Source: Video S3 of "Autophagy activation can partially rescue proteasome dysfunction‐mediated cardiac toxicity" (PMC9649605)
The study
The authors knock down the proteasome subunit gene Prosβ5 by RNAi in the heart of Drosophila, or feed flies proteasome inhibitors, and test whether genetic, dietary or drug treatments that activate autophagy change the outcome.

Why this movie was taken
It is one of a set of heart recordings used to count beats and assess rhythm. Genotype: Prosβ5 RNAi together with overexpressed GFP-Atg8a (an autophagy gene), both driven by the heart driver Gal4 TinCΔ4. Companion movies show the driver-only control (S1) and Prosβ5 RNAi alone (S2). Young adult flies were dissected to expose the beating heart in oxygenated artificial hemolymph at room temperature and filmed with a digital camera on a microscope. It is a single panel; no fluorescent readout is described, so the yellow-brown colour is not stated to report a marker. No clock, scale bar or labels are visible, and frame interval and scale are not given. Beat counts were normalised to 30 s.

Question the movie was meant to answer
How often and how regularly does the heart beat in a fly of this genotype?

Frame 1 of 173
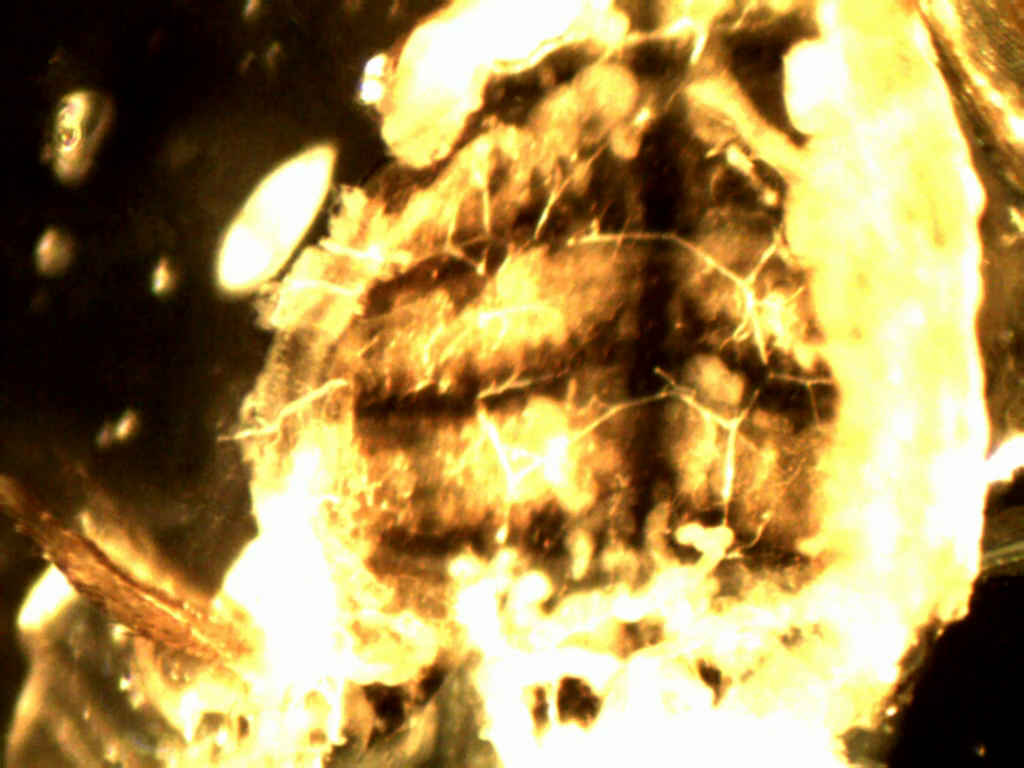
The opened abdomen exposes the fly's heart, a tube of paired, thin-walled cardiomyocytes that runs along the dorsal midline and is slung from the body wall by alary muscles. In Drosophila the beat is myogenic: pacemaker activity spreads from cell to cell, calcium drives circumferential myofibrils to narrow the tube, and the tube then relaxes and refills with hemolymph through valved ostia. Here the heart probably lies along the dark midline strip, between segments of pigmented dorsal cuticle lined with lobed, pale tissue, probably fat body. Branching tracheae, which carry air to the tissues, cross toward it, and the smooth oval body outside the carcass is probably an egg, suggesting a female.

TinCΔ4-Gal4 drives both transgenes in the cardiomyocytes. Losing Prosβ5, which carries the proteasome's chymotrypsin-like activity, should let unwanted proteins build up in cells that must contract continuously. Extra Atg8a, which is lipidated onto autophagosome membranes, may route some of that load to lysosomes. The beat tests whether this is enough to preserve pacing and contraction.

The dissection has left the dorsal wall and its tracheal supply largely in place, but the tube's walls are not distinct, and a single frame cannot separate contraction from relaxation or show that the heart is beating.

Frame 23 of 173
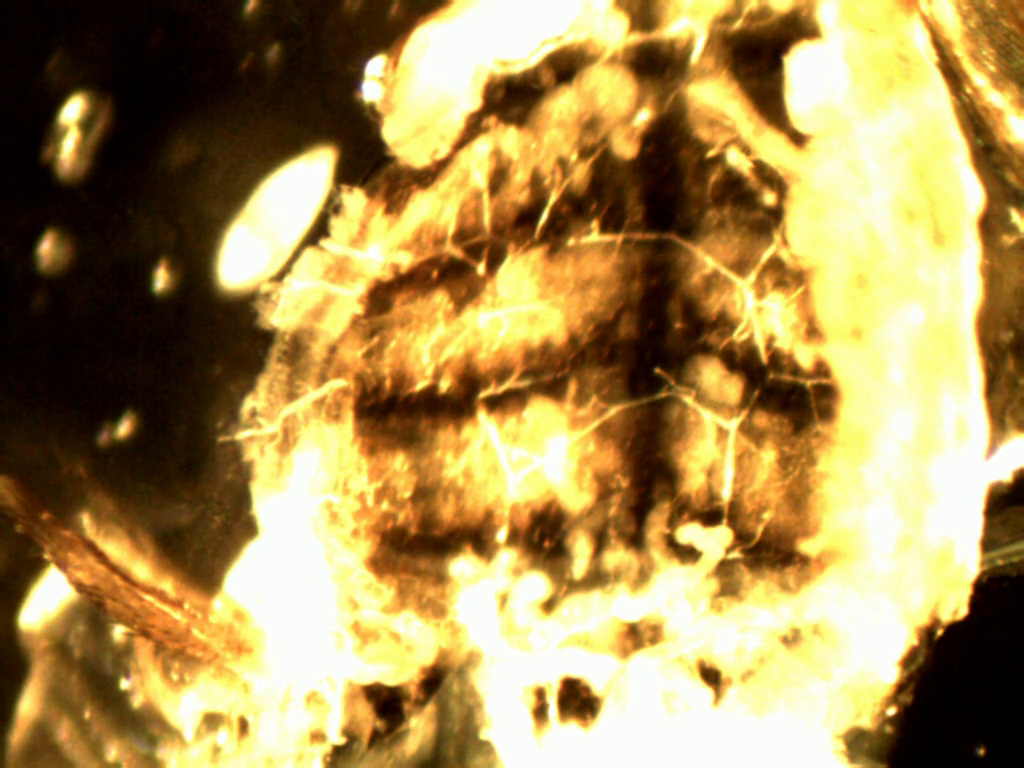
The heart is beating, quickly and briefly. The dark midline strip narrows and pales at about frames 2–3, 6, 9, 12, 15 and 18–19, with a fainter narrowing at 21, so beats are about three frames apart. In each full contraction the pale bands flanking the strip draw together by about a sixth of their separation, and the trachea and probable fat body on both sides move toward the midline. That two-sided inward pull identifies the pale state as systole: calcium is probably shortening the circular myofibrils and drawing in tissue attached to the tube. The wide, dark state is diastole.

The tube is pale for only one frame, rarely two, and frames 1 and 23 both fall in diastole, so comparing those two alone would hide the whole sequence. At 2–3 and 18–19 the end nearer the probable egg narrows a frame before the far end, as if each contraction travels along the tube.

The body wall does not pulse with the strip, so the beat is local to the heart. A free particle outside the carcass turns over the first few frames, probably carried by fluid.

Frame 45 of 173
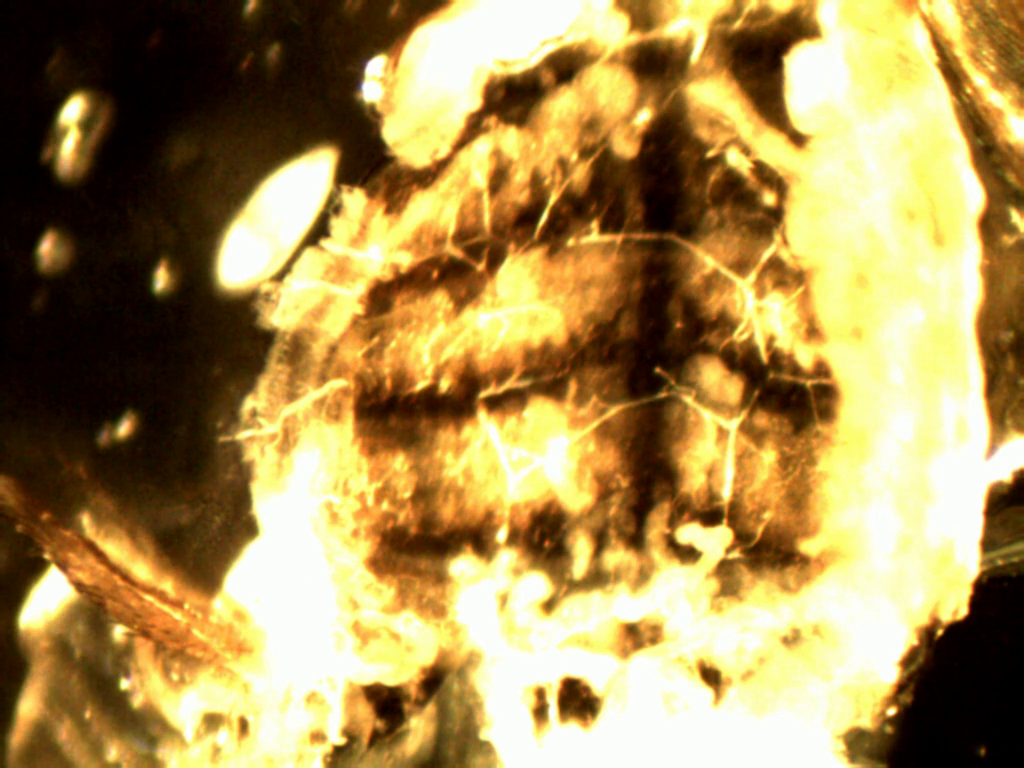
The heart keeps a fairly steady beat, contracting at about frames 24, 27–28, 30, 34, 37, 40 and 43. These seven beats lie two to four frames apart, averaging a little over three, much as before. With contractions this brief compared with the frame interval, a one-frame difference in spacing may be sampling and not true variation in pacing.

The contraction moves along the tube. At frame 27 the end nearer the probable egg is fully narrowed while the far end is almost at rest. One frame later the far end narrows as the first begins to relax. Excitation therefore probably starts toward the egg-side end and spreads from cardiomyocyte to cardiomyocyte, and most two-frame beats here fit that order. Which end of the abdomen is anterior is not clear, so the wave cannot be called forward or backward.

The strip is dark and wide again at frame 45, in diastole. Cardiomyocytes with Prosβ5 knocked down and Atg8a added are plainly able to contract and conduct, but that alone does not show that Atg8a is the reason.

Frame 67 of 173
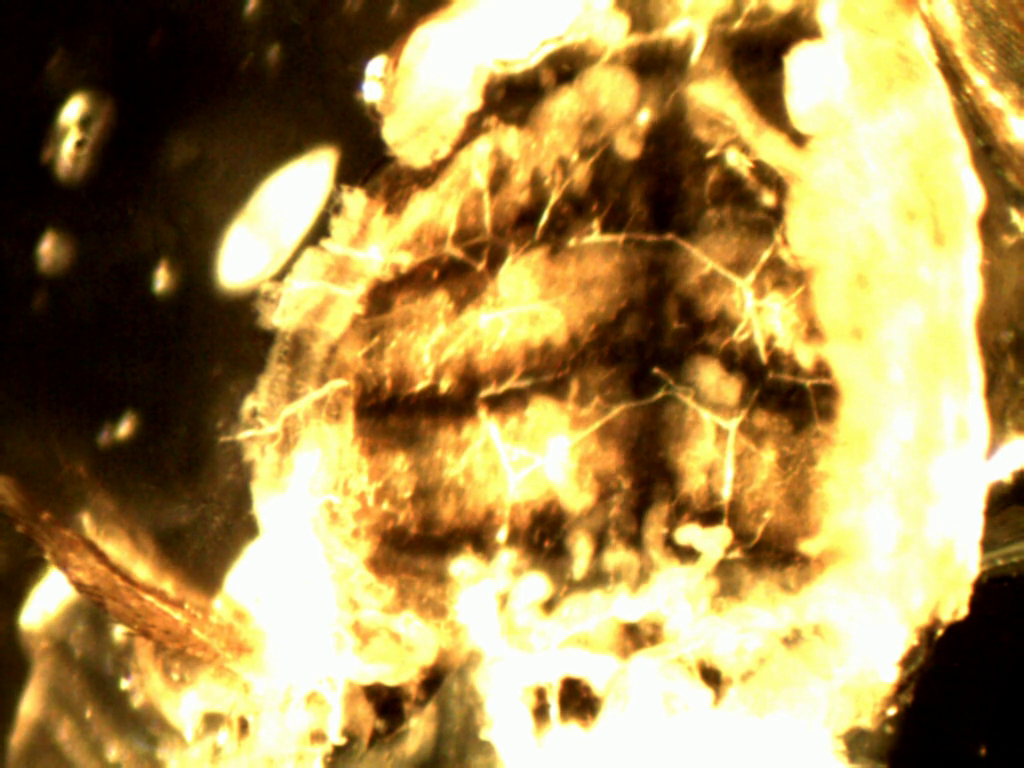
The heart passes through its quietest stretch so far and then resumes. After the beat at frames 43–44, the strip stays wide and dark except for weak narrowings, mainly at the end nearer the egg, at about 49 and 53. Full contractions return at 58 and 61, a partial one appears at 63, and another full beat fills 66–67. In that last beat the egg-side end leads at 66 and the far end peaks at 67, so frame 67 catches the tube in systole. This is why the strip looks pale, its edges close in and the upper trachea bends.

The quiet stretch could be a real slowing of the pacemaker, with weak or incompletely conducted beats. Alternatively, the beats may have continued near their usual spacing with most of each brief contraction falling between exposures. The weak narrowings at 49 and 53 are followed one frame later by a trace at the far end, which favours some continued beating over arrest. One such stretch does not establish arrhythmia from Prosβ5 loss.

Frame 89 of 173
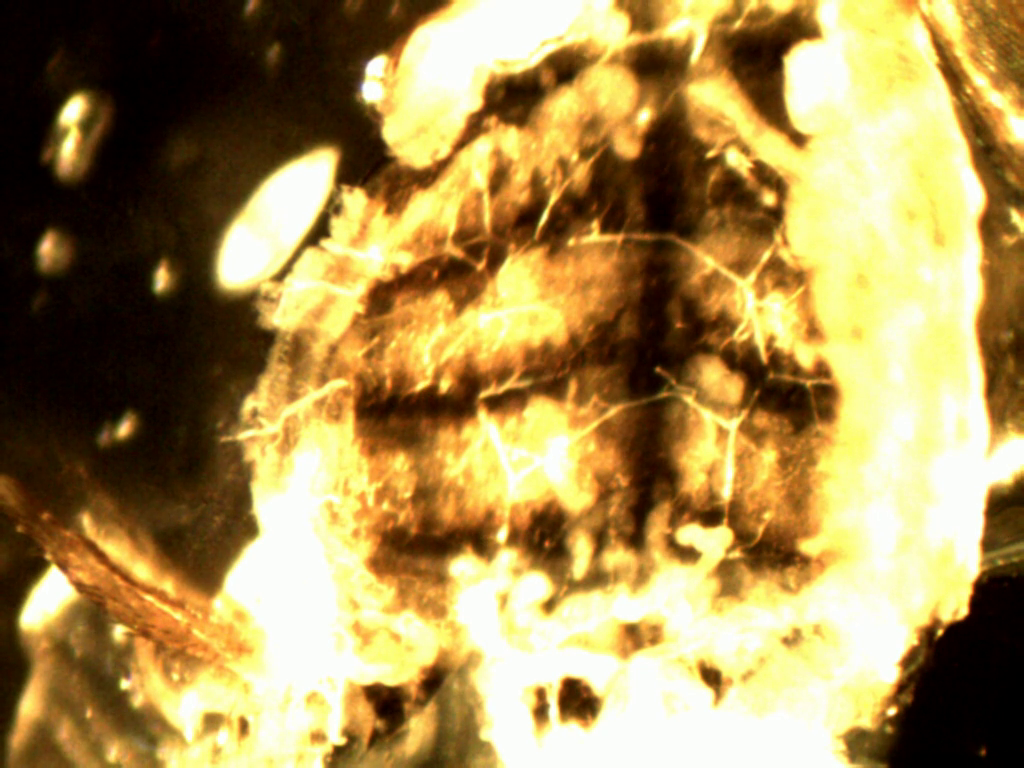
The heart continues to contract, but with uneven spacing. It relaxes at frame 68 and then narrows at about 72, faintly at 74, and again at 78, 81–82 and 85. By 89 the end nearer the egg has begun another contraction while the far end is still relaxed, which is why most of the strip looks dark at that moment.

The visible beats lie about two to six frames apart. The longer gaps could be dropped or slowed beats as pacemaker cells take longer to reach threshold, or brief contractions missed between exposures, so true irregularity is possible but not proven. The contraction again travels from the egg-side end: at 81 that end is strongly narrowed and the far end barely so, and at 82 the far end peaks as the first relaxes. Two beats, at 72 and 85, are seen much more strongly at the egg-side end, as expected if the frame caught the wave early, although weaker conduction to the far end would look the same.

The outer body wall takes no part in these movements. Whether added Atg8a preserves pacing after Prosβ5 loss remains open.

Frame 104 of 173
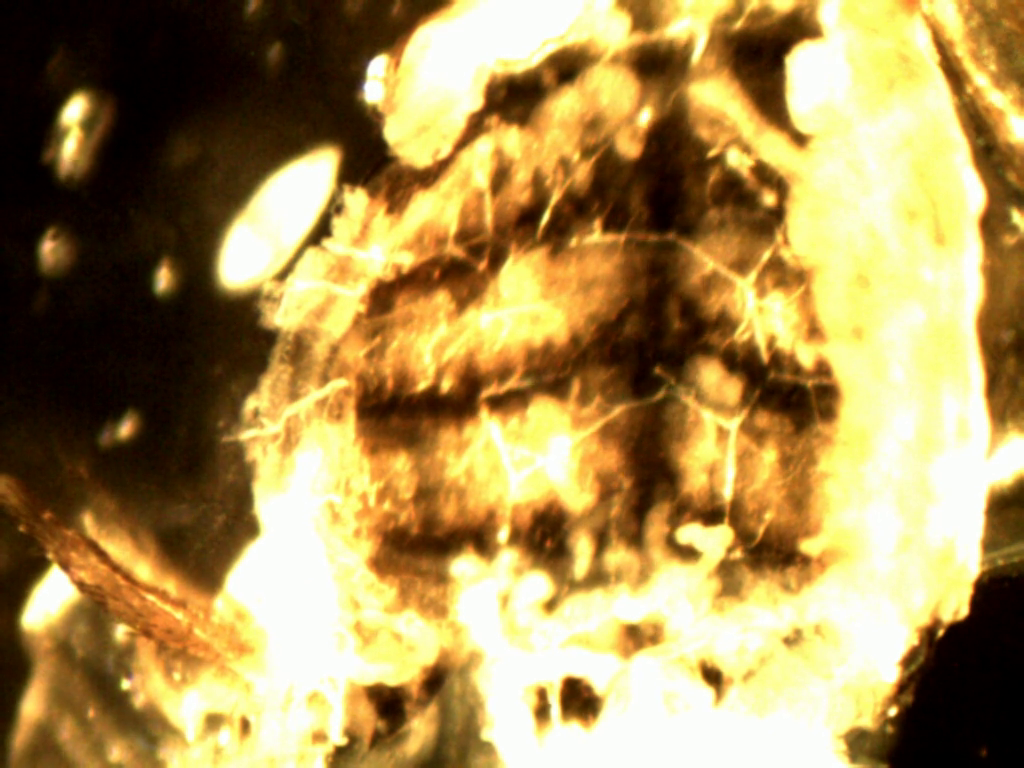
The heart completes the weak beat begun at frame 89 and contracts again at about 93–94, 96, 101–102 and 104. Frame 104 is in systole: the strip is narrowed and pale along its length, the flanking bands have closed in, and the upper trachea is bent where it crosses. Spacing is uneven, with a gap of about five frames between 96 and 101. In the beats that span two frames, the end nearer the egg tends to narrow first, so the contraction still seems to start there.

From about frame 103 the whole view also slides and softens, and the egg and free particles move with the carcass. The preparation or microscope has probably been nudged or refocused. This adds shared motion to the tracheal shift at 104, but it does not explain the flanking bands moving toward each other. That convergence is the better sign of a heartbeat. The beats give a count per frame but no rate in time, and no measure of what the added Atg8a contributes.

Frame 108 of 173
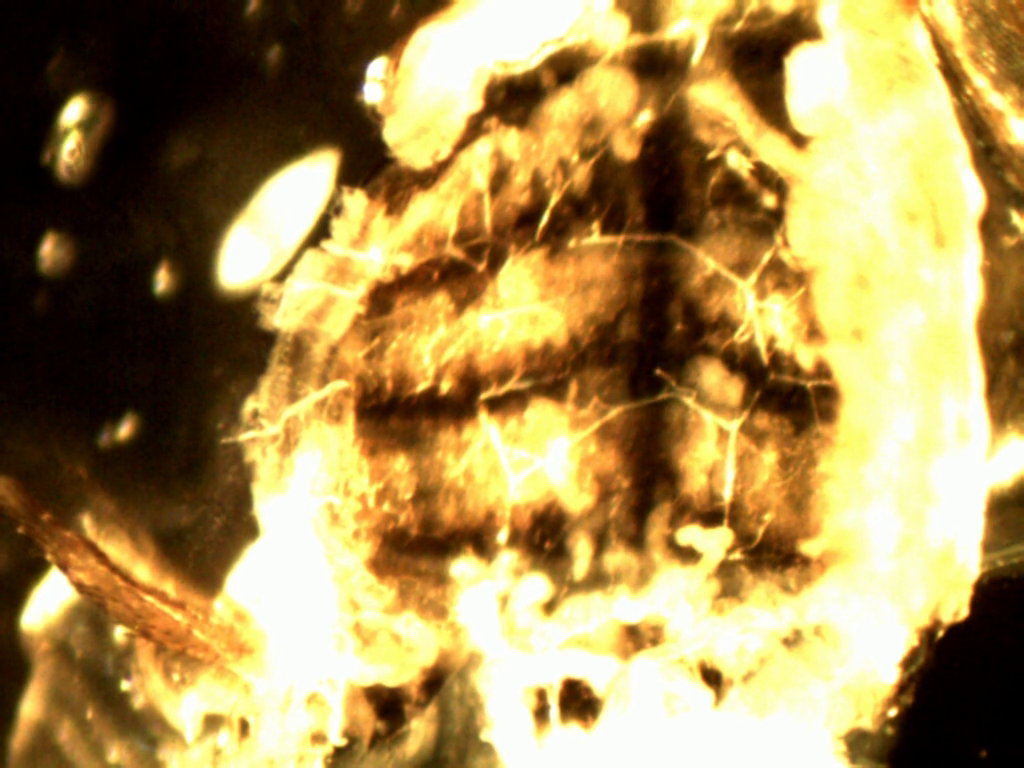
The heart relaxes, contracts and relaxes again within these four frames. The strip is dark and wide at frames 105–106, pales and narrows at 107, and is dark again at 108. At 107 the end nearer the egg is strongly narrowed and the far end only slightly, as expected if the frame caught the wave early in its passage. Calcium must therefore rise and be cleared from the cardiomyocytes fast enough for the tube to narrow and reopen within about two frame intervals.

The flanking bands approach and separate in step with the paling, as they did in earlier beats, so paling marks systole. The carcass, egg and free particles are all sliding together and the view remains soft, so the absolute position of a trachea is a poor guide here. The separation of the tube's flanks is unaffected by that shared motion. Three frames between the contractions at 104 and 107 matches the usual spacing, and no effect of Atg8a on rhythm can be read from so short a stretch.

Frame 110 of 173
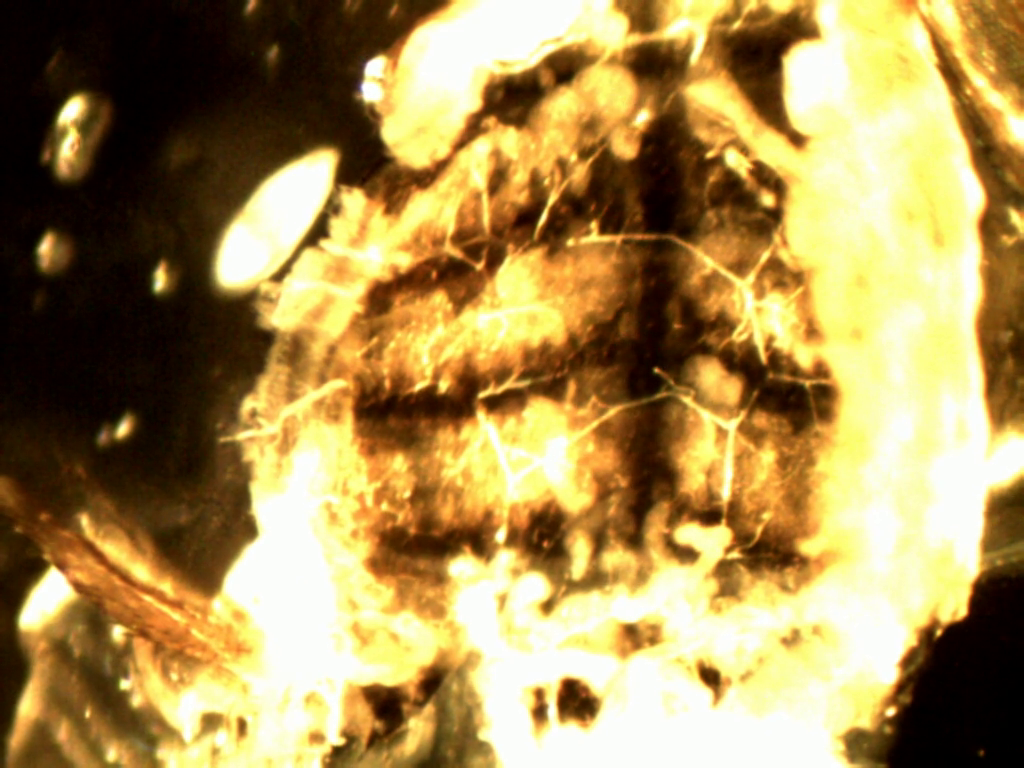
The heart contracts at frame 109 and is relaxed again at 110. The narrowing is strong at the end nearer the egg and in the middle of the strip but slight at the far end. The preceding contraction, at 107, had the same uneven form. Either the frames caught an egg-side wave before it reached the far end, or conduction along the tube was briefly weaker; the frame interval is too coarse to decide.

The two contractions are only two frames apart, shorter than the usual three or so. An early beat would do this, but so would sampling a normal rhythm at different phases, so it is not good evidence of arrhythmia. The view is also still sliding and the dorsal wall is coming back into focus. That sharpening is shared across tissue that does not beat and says nothing about the muscle, whereas the closing and reopening of the strip is local to the heart.

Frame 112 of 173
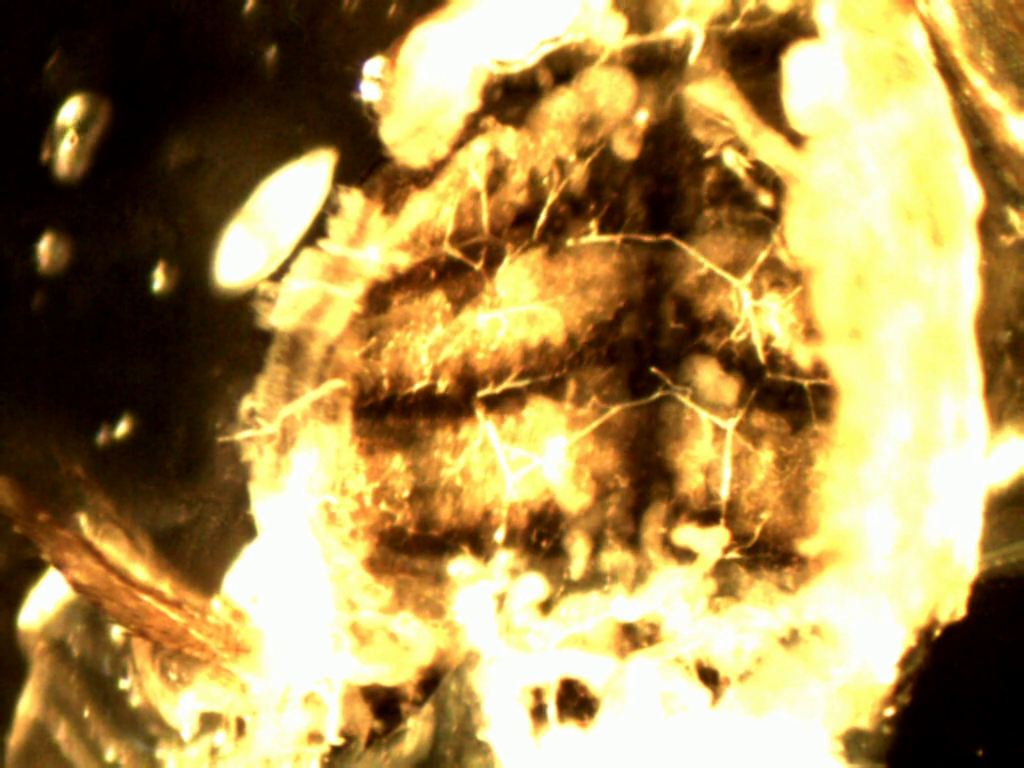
The heart contracts along its whole visible length at frame 112, after resting at 111. The strip pales and narrows from the end nearer the egg to the far end within a single frame step, the flanking bands close in, and the crossing tracheae are drawn toward the midline. This is systole, with calcium-triggered shortening of the circular myofibrils pulling on tissue attached to the tube. The previous contraction, at 109, was strong only at the egg-side end; here both ends are seen narrowed together, probably because the frame fell later in the wave.

Three frames separate this beat from the last, the commonest spacing so far. The carcass and egg are still sliding together, so part of the lower trachea's displacement is shared motion; the inward movement from both flanks is not. Without a frame interval this gives no rate in beats per second, and no measure of rescue by Atg8a.

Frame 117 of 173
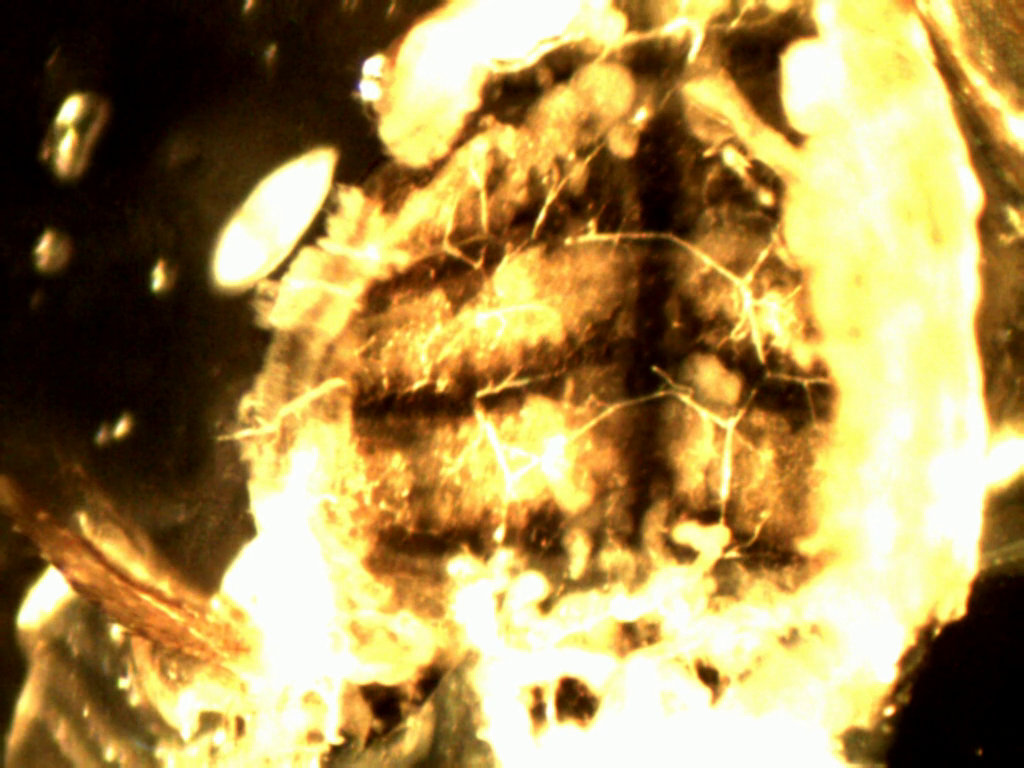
The heart relaxes, beats once more and relaxes again. The strip darkens and widens at frames 113–114, pales and narrows along its full length at 115, and is dark and wide by 116–117. In diastole the cardiomyocytes have cleared their calcium, the circular myofibrils let go, and elastic recoil with alary-muscle tension probably reopens the tube.

The contractions at 112 and 115 are similar in extent and three frames apart, matching the commonest spacing earlier. Each occupies one frame of the three, so systole is brief and diastole longer, although this sampling is too coarse to measure either.

The slide of the whole preparation is now ending. The carcass, egg and particles have all moved the same way and stay displaced, and the dorsal wall is left sharper than before. A nudge or refocus fits this better than muscle activity, and the heart's contractions are as strong after it as before. Nothing here shows what Atg8a contributes.

